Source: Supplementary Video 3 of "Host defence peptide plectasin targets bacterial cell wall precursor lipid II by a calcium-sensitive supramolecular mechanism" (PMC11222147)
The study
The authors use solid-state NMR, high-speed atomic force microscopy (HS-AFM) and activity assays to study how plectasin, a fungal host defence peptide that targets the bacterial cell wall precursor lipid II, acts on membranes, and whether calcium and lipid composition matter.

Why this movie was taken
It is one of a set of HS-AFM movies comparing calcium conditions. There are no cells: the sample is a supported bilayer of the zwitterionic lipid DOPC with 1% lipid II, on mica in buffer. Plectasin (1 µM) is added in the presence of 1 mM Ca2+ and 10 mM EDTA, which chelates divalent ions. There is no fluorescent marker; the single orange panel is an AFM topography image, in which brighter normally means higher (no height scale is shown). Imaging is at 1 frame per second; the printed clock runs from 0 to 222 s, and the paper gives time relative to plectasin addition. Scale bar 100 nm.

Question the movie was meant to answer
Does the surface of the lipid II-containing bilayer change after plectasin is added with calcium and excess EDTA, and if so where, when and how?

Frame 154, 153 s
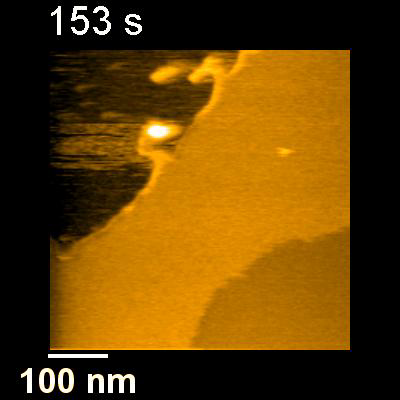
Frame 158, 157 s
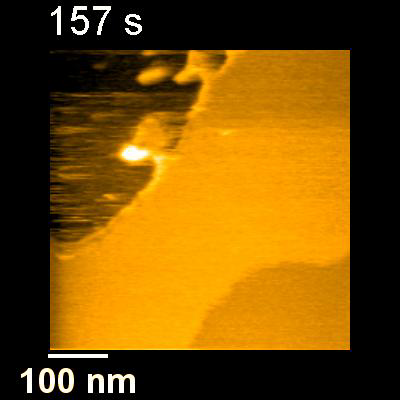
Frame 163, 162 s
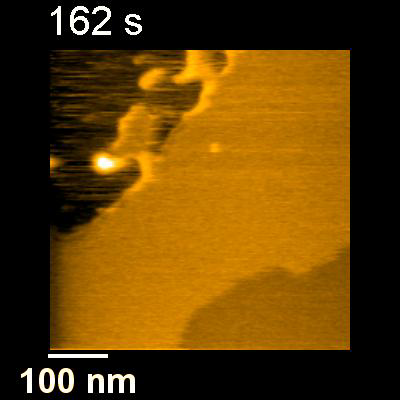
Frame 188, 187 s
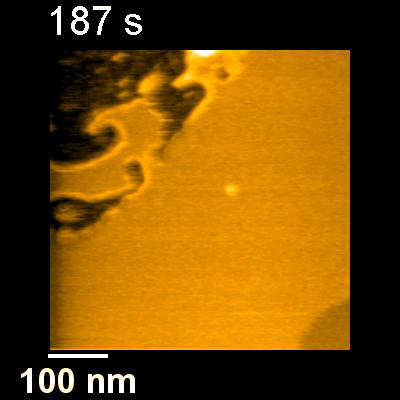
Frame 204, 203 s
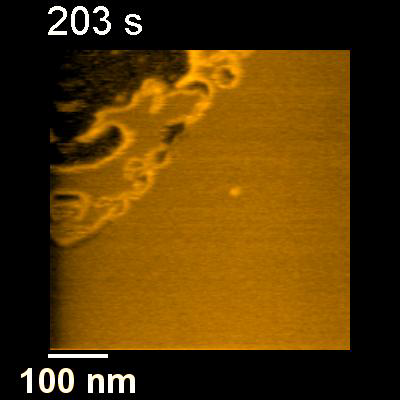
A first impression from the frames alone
The particle on the layer wanders for tens of seconds, then stops almost completely as the layer closes over the field. Seen in the sampled frames: from 139 to 171 s the spot changes place by tens of nm and up to about 100 nm between frames, and often looks smeared along the scan direction. From about 183 to 222 s it looks compact and stays within about 10-15 nm, mostly slow drift shared with the gap edge. Tip dragging was suggested earlier, but the tip keeps scanning throughout, so dragging alone does not explain the arrest. Inference: the surface under the particle may have changed from mobile to stiff or crowded after the layer formed, as expected if a plectasin assembly matures or jams. Capture at one defect, or lower imaging force, would look the same. It may not be the same particle throughout.

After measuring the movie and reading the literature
A wandering speck sticks to the peptide layer
In one movie, one tiny speck moved about 30 nm every second over a peptide-coated membrane and then nearly stopped within a second or two, before the coating had filled the view; why it stopped was not tested.

The cause of this event is untested. The deciding tests (many tracers, force logs, FRAP) cannot be run from the files, and the count is one speck, one stop, one movie.

Plectasin converts the lipid II bilayer into a higher layer spreading from the bilayer edge. A small raised speck appears at about 138-139 s and remains to the end. I measured its position in every frame from 139 to 223, with hand seeds until 169. Its median one-second step is 32 nm over 27 steps, then 2.1 nm over 56 steps. The break is at about 166 s, not 171-183 s as first noted. It is followed by a creep of roughly 40 nm relative to the gap edge until about 190 s, with moderate registration quality, and then by near-fixity.

The stop does not coincide with closure of the layer: an unconverted corner stayed in view until about 192-196 s. By eye, local layer age does not fit either. The stop site had been converted for about 54 s, and just before stopping the speck took 16-54 nm steps over nearby layer of similar age. The quantitative age map failed, so this is a visual judgement.

The microscope is not excluded. For a real change at the surface: mobile-phase displacements have no net direction, and noise on a layer patch is flat across the break. Against: noise in the gap rises around the break, some mobile images are sheared, and a disturbance at 157 s brought a brightness change and an apparent 22 nm shift, although large steps continued for nine more seconds.

The simplest reading, at about even odds, is that one loosely held particle became stuck. The later creep does not fit one firm capture neatly. Layer-wide stiffening would suit the paper's rigid supra-structures, and the two-part slowing is compatible with it, but one speck cannot show it. A one-frame streak on the late layer points weakly the other way. I noticed no comparable tracer in sampled frames from four other movies.

Extended Data Fig. 7C shows this movie, with the speck visible at 183 s but unmarked. Figs 4 and 5 and the supplement's captions do not treat it. The nearest opened paper besides the source, on NZ2114, reports the same kind of assemblies without a tracer. What remains is a single stop event, worth a note and not a claim.

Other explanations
1. Motion was partly tip-driven, or tip force/adhesion changed. About 22%. For: sheared images at frames 147, 159 and 161, and more variable line slope early (SD 0.60) than later (0.21-0.28); gap noise rises near the break; an instrument disturbance at 157 s with a mid-frame brightness change and about 13 px (22 nm) edge shift; noise in one region falls from about 5 to 4.2 at frame 159; in the creep phase 22 of 24 images lean the same way, which could be speck shape or tip contact. Against: no net drag; large steps went on for 9 s after the 157 s disturbance; noise on a fixed layer patch is flat. No force log, so it cannot be excluded.

2. The layer as a whole stiffens, jams or matures (first reader). About 15%. For: the source paper describes rigid supra-structures, and the two-part slowing (stop, then creep, then fixed) is compatible with gradual stiffening. Against: first drop is abrupt; nearby layer of similar age had allowed motion (by eye); conversion incomplete. A single-frame streak on the late layer (1 of 56 frames, frame 217) weakly suggests something was still swept over it.

3. A different particle before and after. About 10%. For: a 54 nm jump just precedes the stop; frames 139, 146, 158 and 162 give weak detections. Against: similar brightness on both sides.

4. Drift or repeated-frame artefact. About 3%: the speck moves relative to the gap edge while the scene keeps changing.

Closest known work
Nearest opened: the source, PMC11222147 (passages): same experiment, rigid supra-structures and altered lipid mobility, no tracer. Next, PMC13139365 on NZ2114 (passages): same HS-AFM approach; dynamic small oligomers without Ca2+, rigid supra-structures with it; no tracer stop in the passages read. What is left as new is only the single stop event.

Seen as search abstracts only, not opened: PMC7368039 (HS-AFM tracking of nanotube porins diffusing in bilayers), the nearest in kind of measurement, whose treatment of trapping is unchecked; PMC9268156 (DNA origami diffusing then assembling on a bilayer); PMC7496922 (HS-AFM tip disturbs binding); PMC9365693 (teixobactin and lipid II).

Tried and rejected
Automatic spot finding without seeds mostly caught gap-edge structures. A conversion-time map by threshold failed because image tilt labelled unconverted membrane as layer; its ages, correlation and coverage curve are not used. One registration script stopped with an error and was rewritten. Extra detections at frames 152-167 lie along the advancing front and were taken as filter artefacts. The first version of this report called image noise unchanged; that holds for the layer patch but not for the gap, so it is withdrawn as a general statement. Video 6 could not be opened (limit of five), and no tool calls remained for further tests after the first submission.

